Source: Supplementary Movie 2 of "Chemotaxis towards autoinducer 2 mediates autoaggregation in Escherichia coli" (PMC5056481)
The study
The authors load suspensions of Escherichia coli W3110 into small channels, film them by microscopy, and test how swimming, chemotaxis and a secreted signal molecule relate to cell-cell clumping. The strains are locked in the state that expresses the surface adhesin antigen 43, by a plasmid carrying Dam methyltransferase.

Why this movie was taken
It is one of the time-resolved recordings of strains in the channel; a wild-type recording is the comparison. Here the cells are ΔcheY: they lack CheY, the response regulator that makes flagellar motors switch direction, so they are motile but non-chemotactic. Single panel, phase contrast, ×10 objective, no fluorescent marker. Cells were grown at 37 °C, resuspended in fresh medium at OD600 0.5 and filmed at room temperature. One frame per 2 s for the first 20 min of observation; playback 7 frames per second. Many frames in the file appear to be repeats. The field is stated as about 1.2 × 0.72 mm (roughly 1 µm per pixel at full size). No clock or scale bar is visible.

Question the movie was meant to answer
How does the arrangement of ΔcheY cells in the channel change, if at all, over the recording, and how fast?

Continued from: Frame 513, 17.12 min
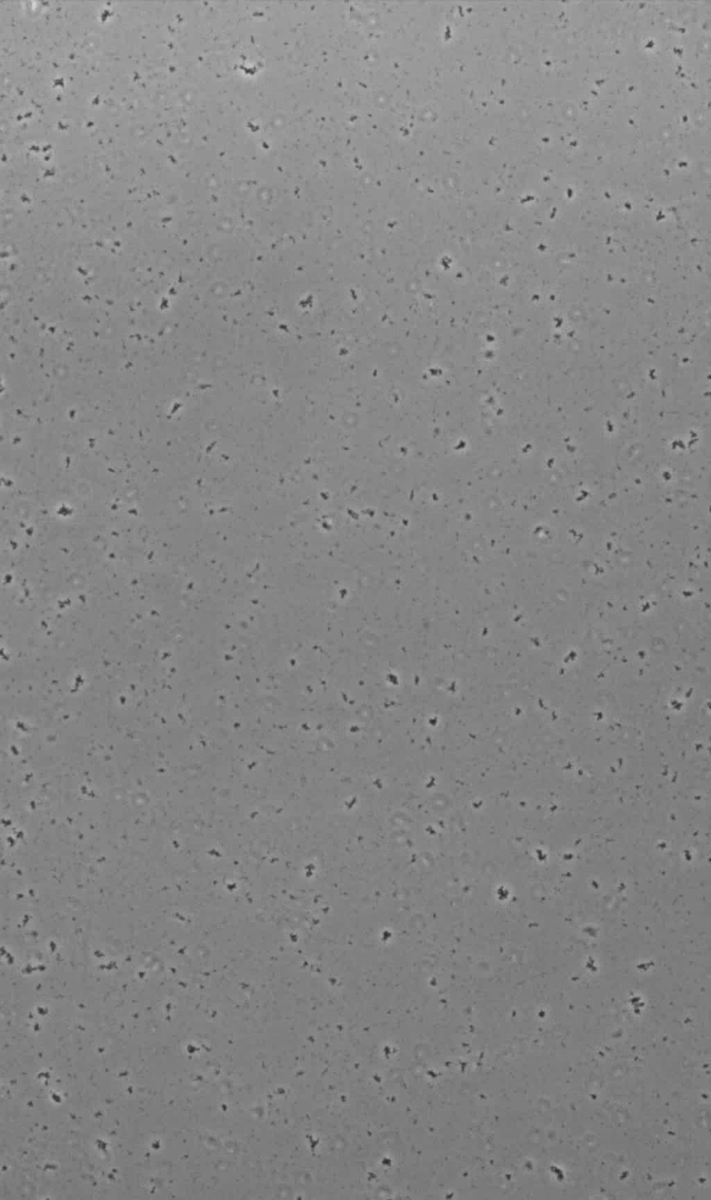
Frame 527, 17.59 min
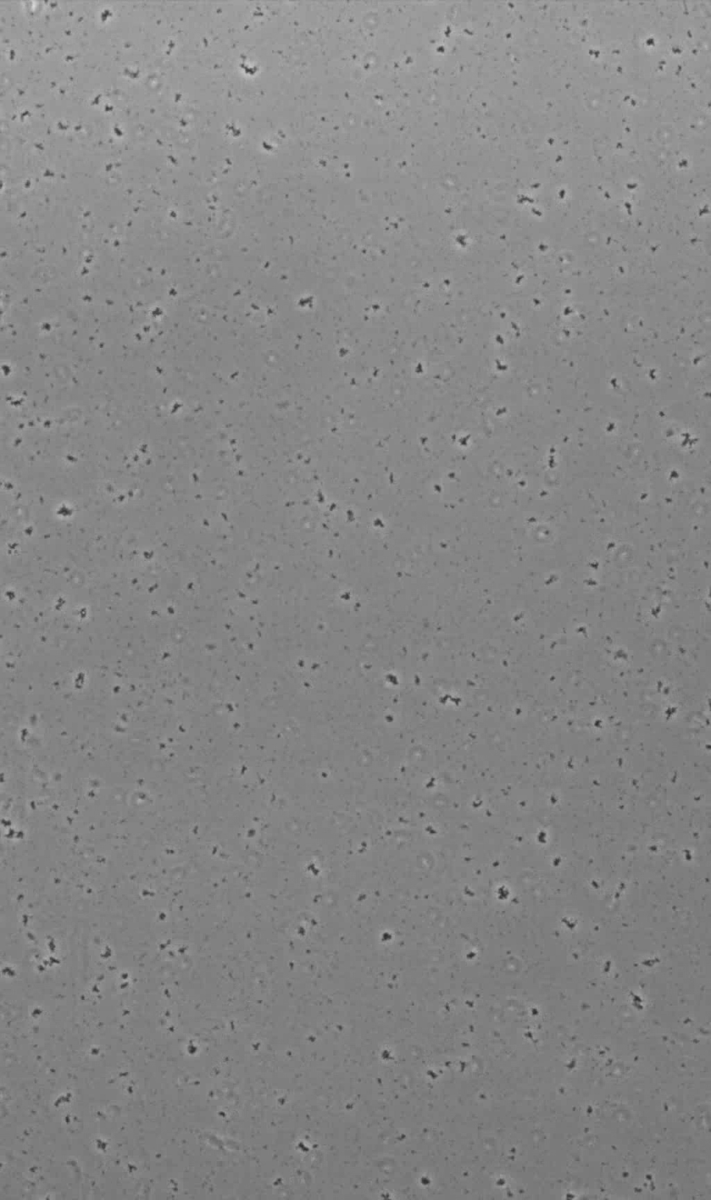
The cells make one contact that holds and another that does not, so capture is still hit-or-miss. Near mid-field, a compact group and a smaller body about 35–40 µm apart give way within some 10 s to one elongated, branched group, which stays together for the remaining 18 s. Probably they collided and antigen 43 held them roughly as they met, though I cannot follow each partner continuously. Elsewhere, two bodies sit end to end for about 8 s and are gone 6 s later, so that encounter was weak or only an overlap in depth.

A haloed group creeps about 25 µm, mostly in the first 15 s, then nearly stops, while several groups stay anchored. One of these changes outline without leaving its place, as a clump tethered to the floor and turned by its own flagella might.

Single cells remain abundant, and no dominant clump or depleted zone forms: the merger is local and needs no steering.

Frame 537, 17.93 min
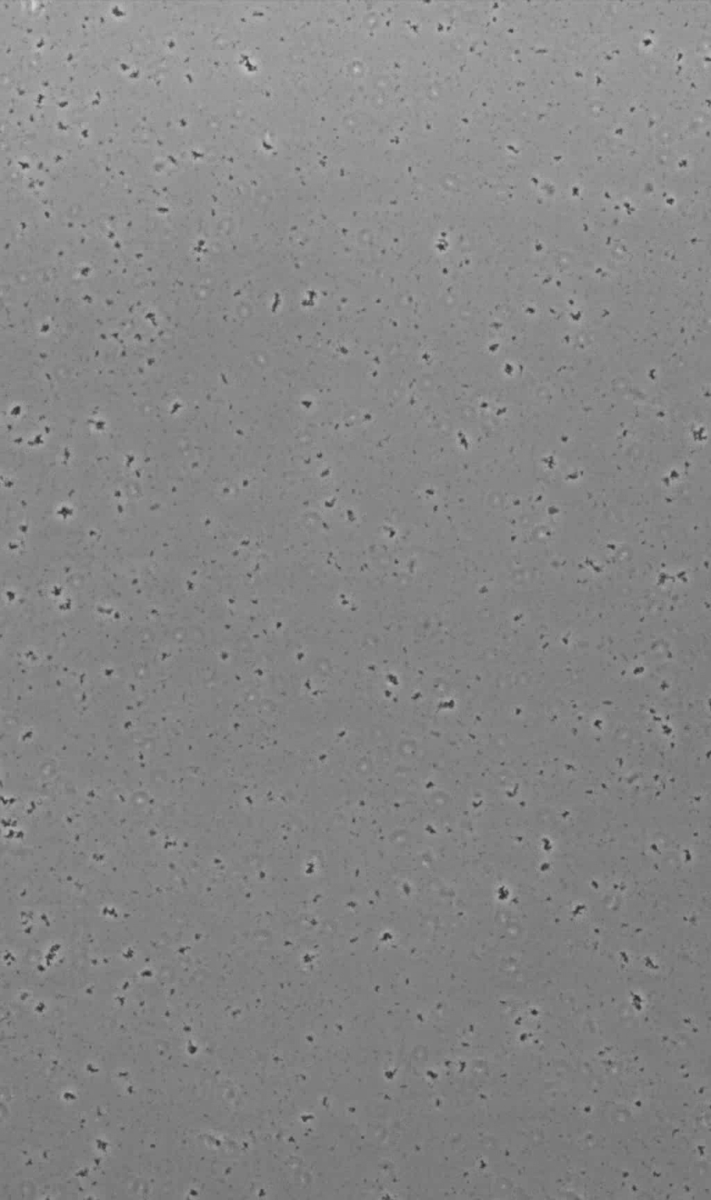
The cells' last mid-field merger has held: the branched group stays in place and becomes more compact over 20 s. This supports real capture, with antigen 43 probably retaining the partners while trapped flagella, or simply turning, tighten the outline.

A second local addition seems to happen beside another anchored group. Several small bodies give way within about 4 s to one elongated group, which keeps its place for some 12 s. It then swings upright and lengthens as a small body beside it disappears, probably captured. It still ends roughly 35 µm from its anchored neighbour, so the two have not joined.

Nearby, a compact group, if followed correctly, travels about 75 µm, fast at first and then slowing, while groups around it stay fixed. Bulk flow is therefore an unlikely cause; residual flagellar thrust, then drag or contact with the floor, fits better.

Single cells remain abundant, with no dominant clump or depleted zone.

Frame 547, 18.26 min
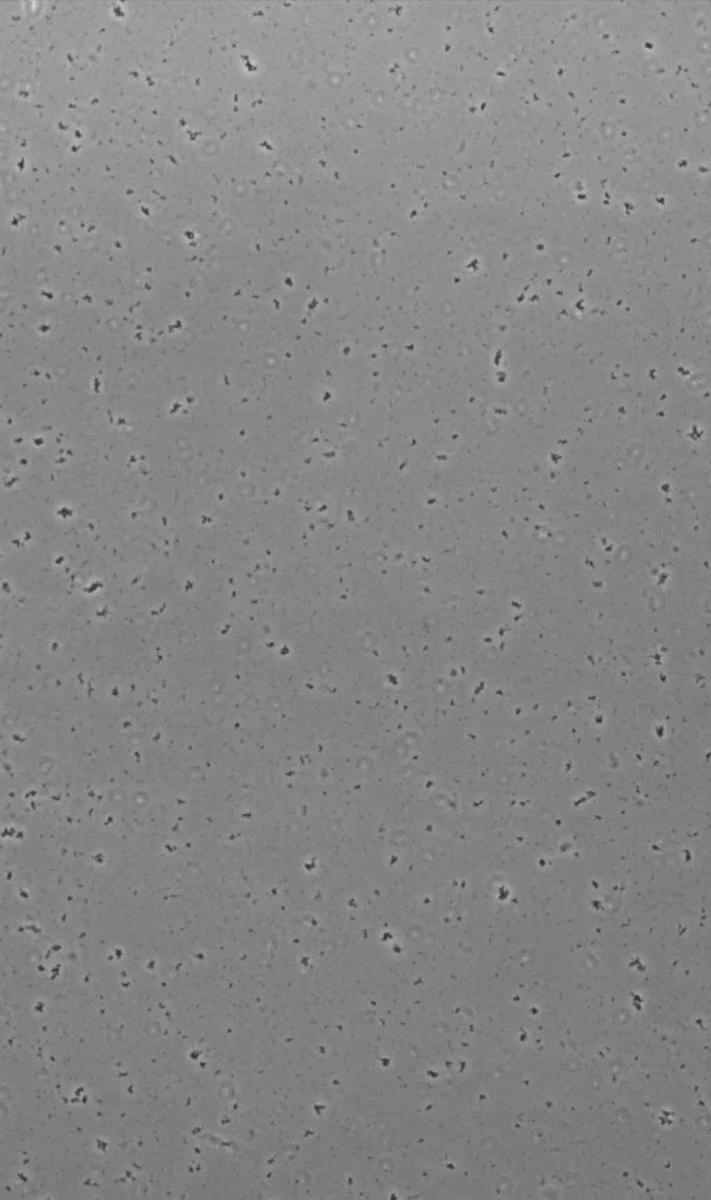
The cells' captures are proving reversible or mobile, and neither recent addition simply persisted. The upright group beside an anchored neighbour opens within about 4 s into a short row of small bodies that almost reaches that neighbour, then separates. My reading of it as a gain by capture was therefore too firm: it was a weak contact or an overlap in depth. The neighbour keeps its place while turning from irregular to compact to elongated, probably reorienting under trapped flagella. Another body comes within about 20 µm of it and moves off again uncaptured.

The mid-field merger has left its spot, and a similar elongated group, apparently the same one, now lies 35–40 µm away, so it was held together but not anchored. A compact group creeps about 20 µm in the first 10 s and then stops, while several others stay fixed, which again suggests individual propulsion and floor contact rather than bulk flow.

Single cells remain abundant, and no dominant clump or depleted zone forms.

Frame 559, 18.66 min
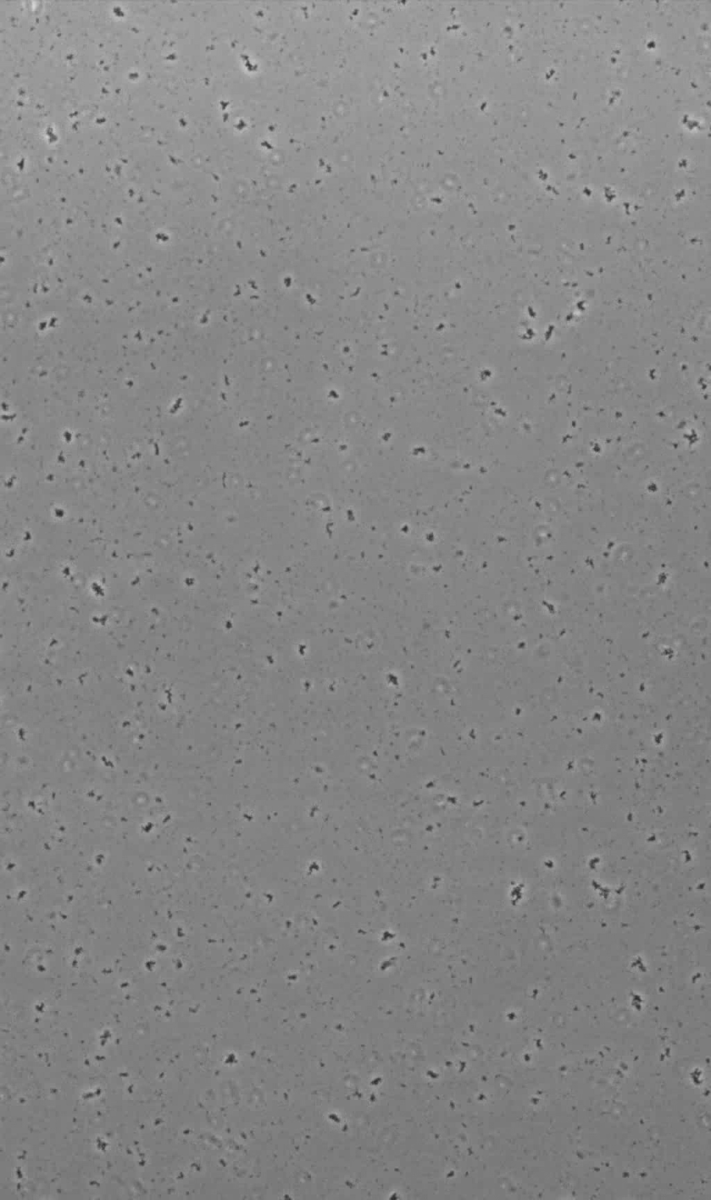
The cells' turning pair now comes apart. Its two halves touch end to end at the start, then lie about 40 µm apart within 4 s and about 70 µm apart within 12 s, each staying in one piece as it moves. They had kept within some 35 µm of each other since before 16 min, opening and closing repeatedly. Probably a weak antigen 43 link between the halves gave way to opposed flagellar thrust while the denser bonds within each half held. They may instead have been close companions that only touched from time to time.

Contacts also form. Near one edge, two bodies about 30 µm apart close their gap and end side by side, too late to judge whether they stick. A firmer addition occurs nearby: an anchored group and a small neighbour become one elongated body within about 8 s, which then holds its place for 16 s while turning, consistent with capture.

A compact group shifts about 25 µm in 4 s and then only jitters, while the mid-field group stays fixed, again favouring individual thrust and floor contact over bulk flow. Single cells remain abundant and clumps scattered, without collective gathering.

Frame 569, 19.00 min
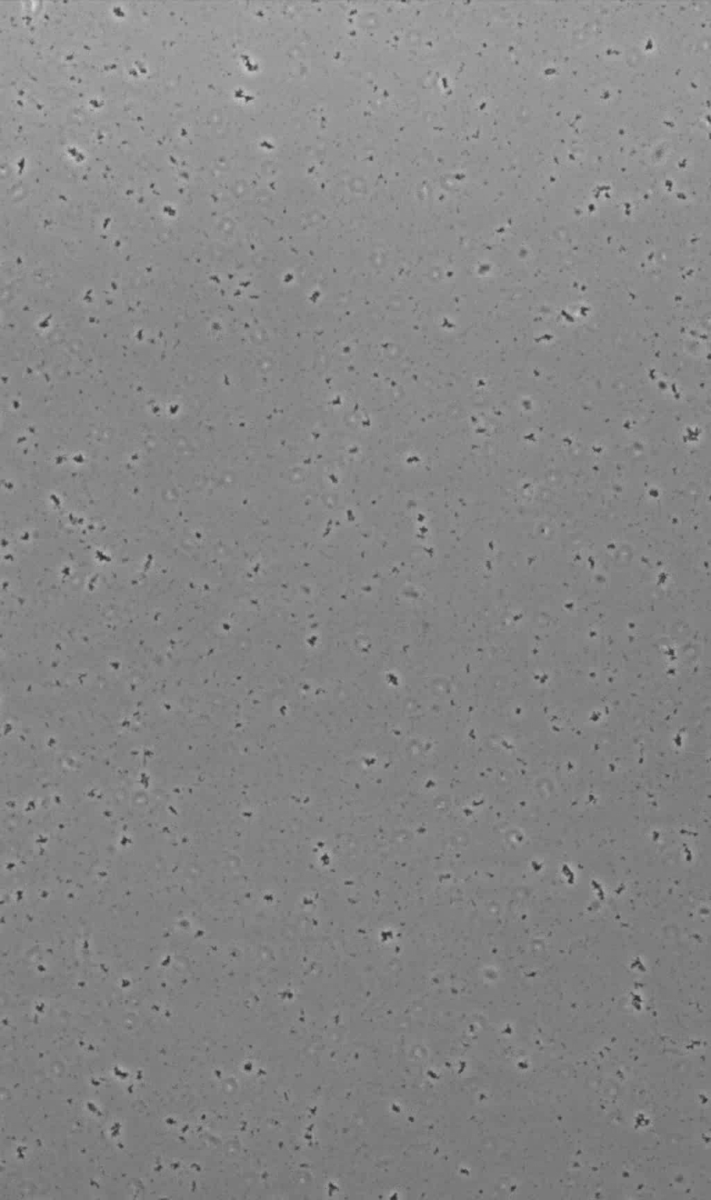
The cells' groups now seem to exchange partners: one contact opens as another forms. Beside an anchored group, three small bodies draw into a row about 30–35 µm long within 4 s, and the row comes apart within a further 2–6 s. One piece then moves about 50 µm away and ends pale and haloed, probably out of focus. Another swings toward the anchored group and lies against it for the last 6 s, too briefly to call capture. The anchored group barely moves, so flagellar thrust within the pieces, rather than bulk flow, probably breaks weak antigen 43 contacts, although overlap in depth could mimic the row.

Nearby, small bodies shuffle within 20–40 µm of another fixed group without joining it. Farther away, a compact group, if followed correctly, drifts about 80 µm and also pales.

The mid-field group stays fixed without growing. Single cells remain abundant, with no dominant clump or depleted zone. These 20 s show unsteered encounters rearranging small clumps; they are too short to show whether clumps grow overall.

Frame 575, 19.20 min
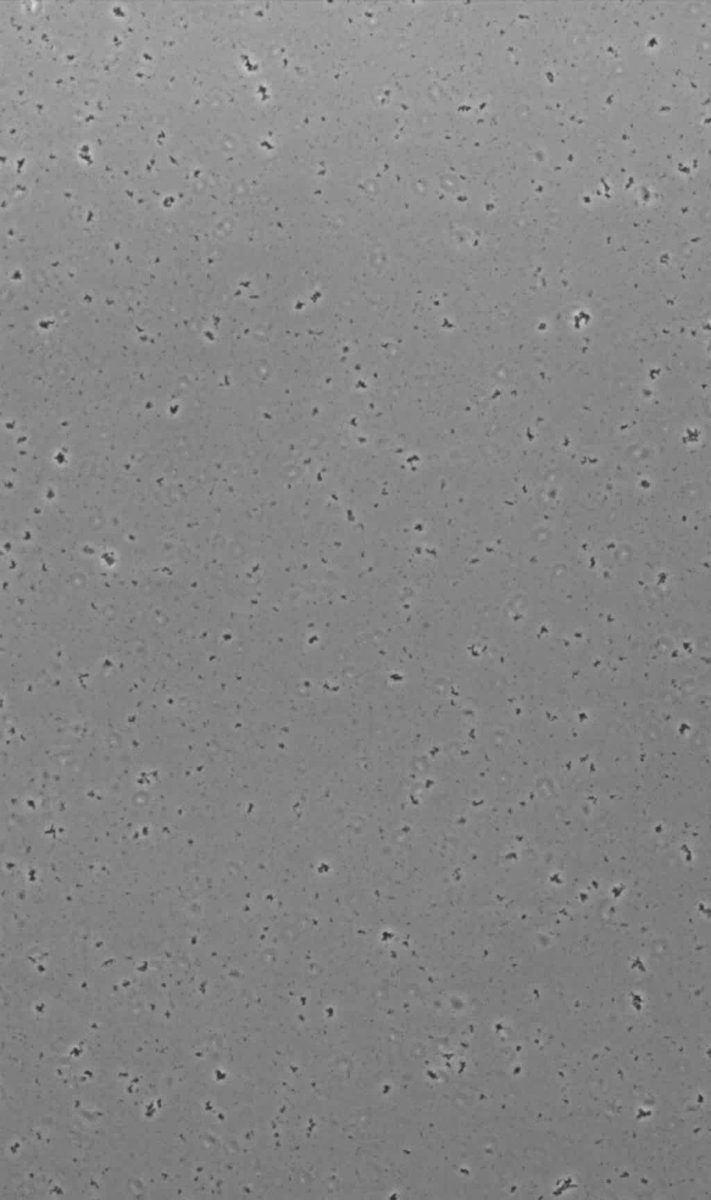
The cells' groups now show a contact that folds as well as holds. Toward one side, an elongated group and a neighbour about 18 µm away join end to end within 2–4 s. The elongated group then swings in against its partner, and by about 8 s they form one compact, haloed group that keeps its place for the last 4 s. A third body briefly comes close to their outer end, but stays out and finishes about 40 µm away, smaller and paler. Probably antigen 43 made a flexible first bond, and trapped flagella pivoted one group until more surface could stick; turning in depth could also shorten the outline.

Near the opposite edge, a loose row likewise draws into a compact group. The reverse happens elsewhere: two elongated groups give way to several smaller bodies, by breakage or tilting.

The mid-field and several other groups stay fixed, single cells remain abundant, and no dominant clump forms: unsteered contacts still rearrange material locally.

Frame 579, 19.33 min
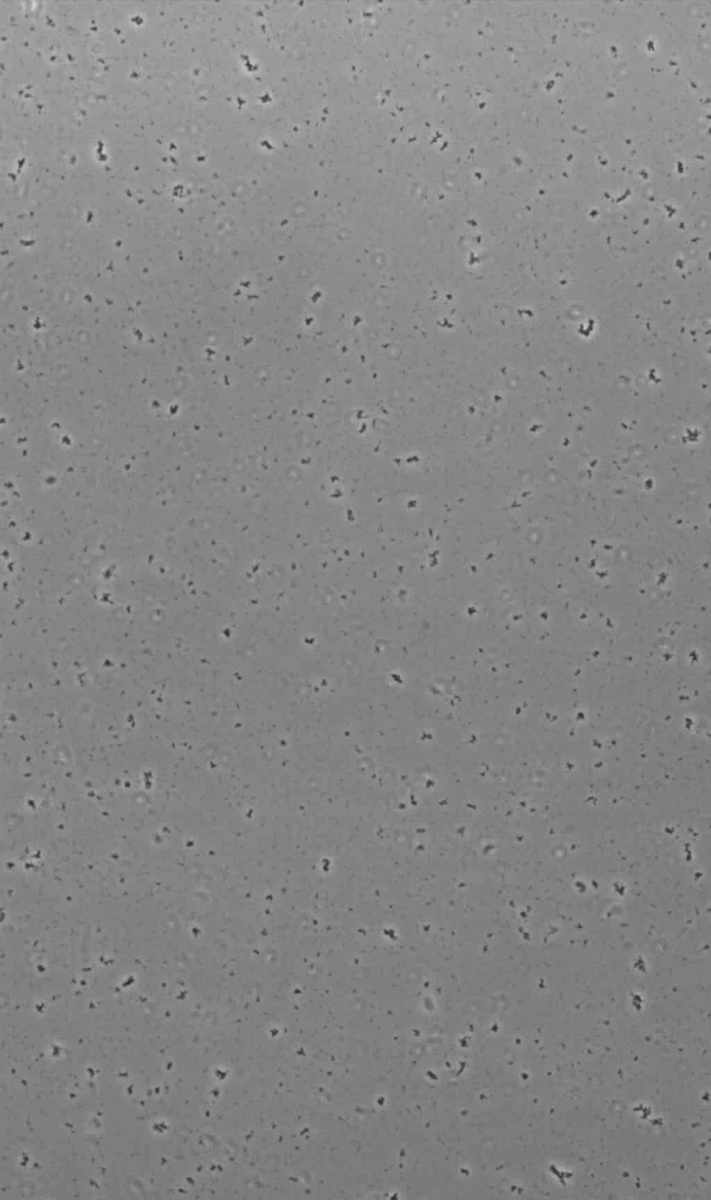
The cells' compact groups are now opening, which shows that close packing does not guarantee a lasting bond. On one side of the channel, a compact group unfolds within about 2 s, becomes branched, and by 8 s has given way to two bodies about 20 µm apart. Farther along, a haloed group creeps roughly 15 µm, stretches out and likewise ends as two bodies. Probably flagella pushing in different directions pull apart weak antigen 43 contacts, though tilting in depth could mimic splitting.

The group that has just folded inward behaves differently: it opens only as far as a hook and stays in one piece, so its end-to-end merger holds. Folding may still help by bringing more surface into contact, but one example cannot show it.

In a neighbouring pair, one group stays fixed while the other swings around it and the gap widens from about 18 to 25 µm. That could be a loose tether or independent motion.

The mid-field group and several others stay anchored. Single cells remain abundant and no dominant clump forms, so these 8 s bring rearrangement, with no clear net growth.

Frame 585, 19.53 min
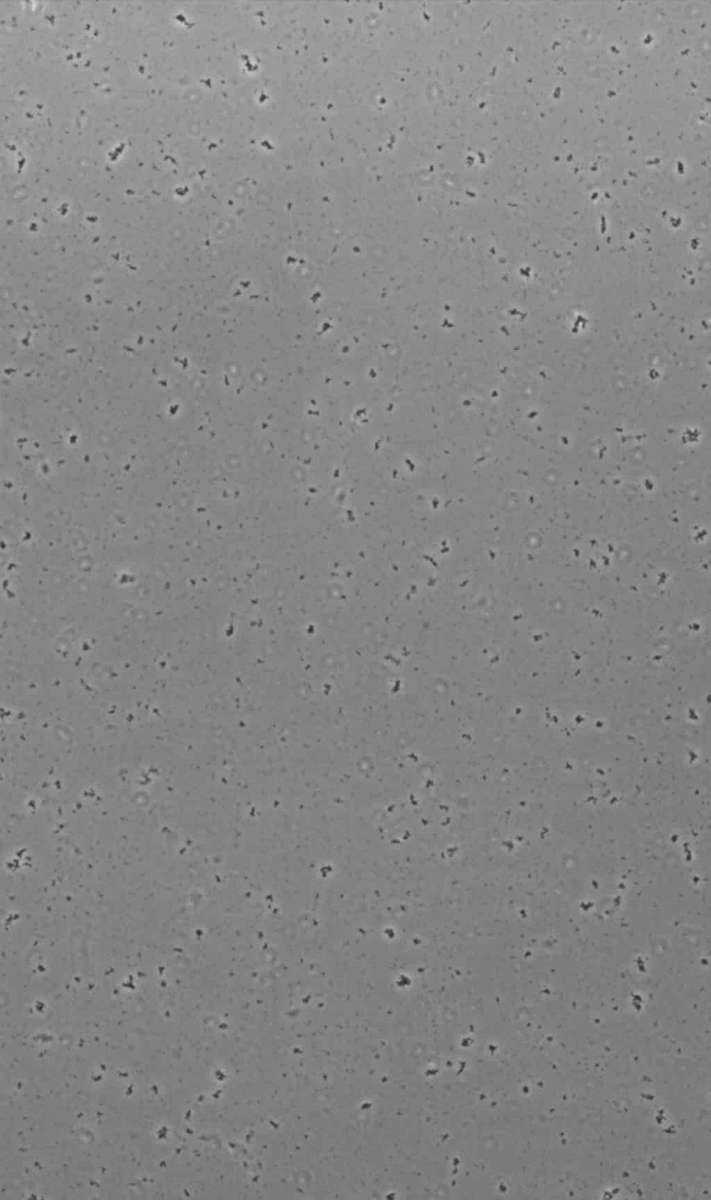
Some of the cells' groups behave as coherent bodies over these 12 s. The curved, haloed group toward one side turns clockwise by roughly half a turn while shifting only about 10 µm, and keeps its hook-like outline throughout. Keeping that shape while turning suggests its cells are firmly joined, probably by antigen 43, in contrast to the groups that opened last time. The persistent turning direction fits flagella that cannot reverse and whose pushes do not balance, although a swirl in the fluid or a tether to the floor could contribute.

Nearby, another group creeps about 50 µm, steadily and then more slowly, and goes from branched to compact, while a star-shaped group beyond it stays fixed. Toward the opposite end, a pale, haloed body darkens into a compact group as it moves some 30 µm. It probably came into focus, so the appearance of a dark clump need not mean new aggregation.

Single cells remain abundant, with no dominant clump or depleted zone.

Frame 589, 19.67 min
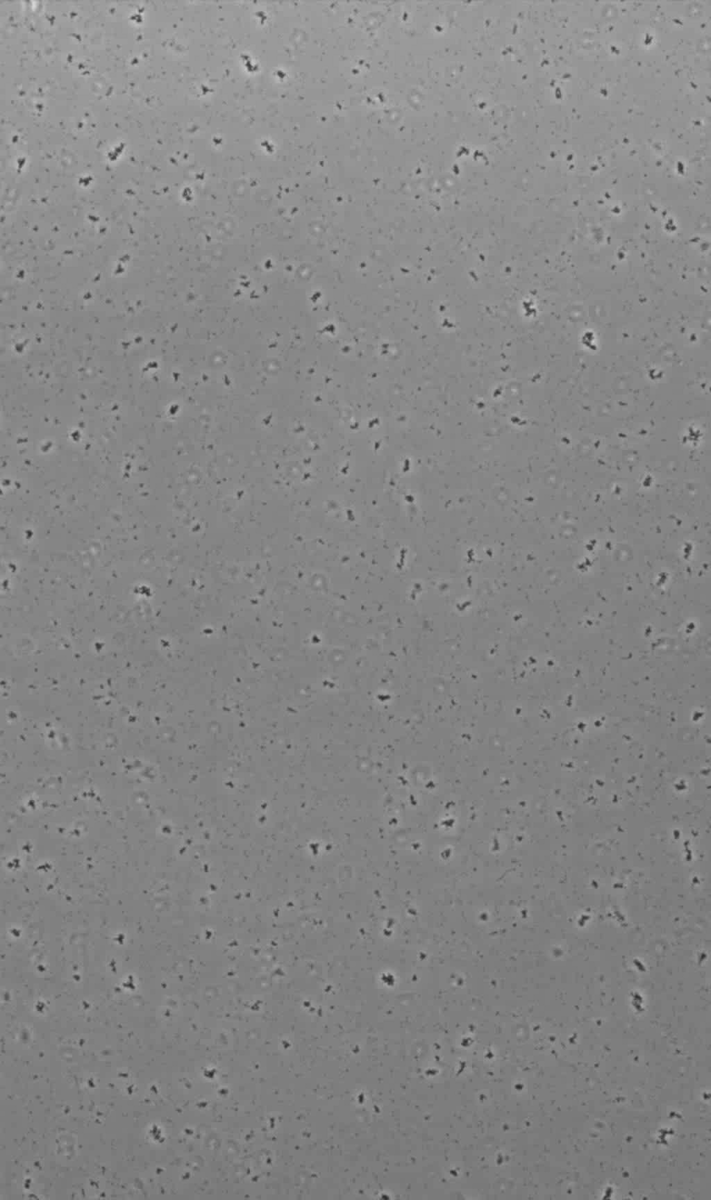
The cells make one clear local merger in these 8 s, between groups on the same side as the turning, hook-shaped one. An irregular group moves toward a smaller elongated one while the smaller one shifts only slightly. Their gap shrinks from about 40 to 23 µm in 4 s, mostly at the end, and 2 s later a single larger, haloed group lies there, still together at the last frame. Uneven flagellar thrust probably brought them together and antigen 43 probably holds them, but 2 s is too short to call the contact lasting.

The mid-field group, in place for almost 4 min, now comes loose and moves about 20 µm. Anchoring is therefore reversible too, perhaps because trapped flagella work the group free of the floor.

The hook-shaped group shifts about 20 µm and changes from hooked to branched to compact. My earlier reading of a firmly joined body was therefore too strong: it may flex, or turn in depth. A straight column nearby becomes compact, then loosens and pales, by breakage or loss of focus.

The star-shaped group stays fixed, single cells remain abundant, and no dominant clump forms.

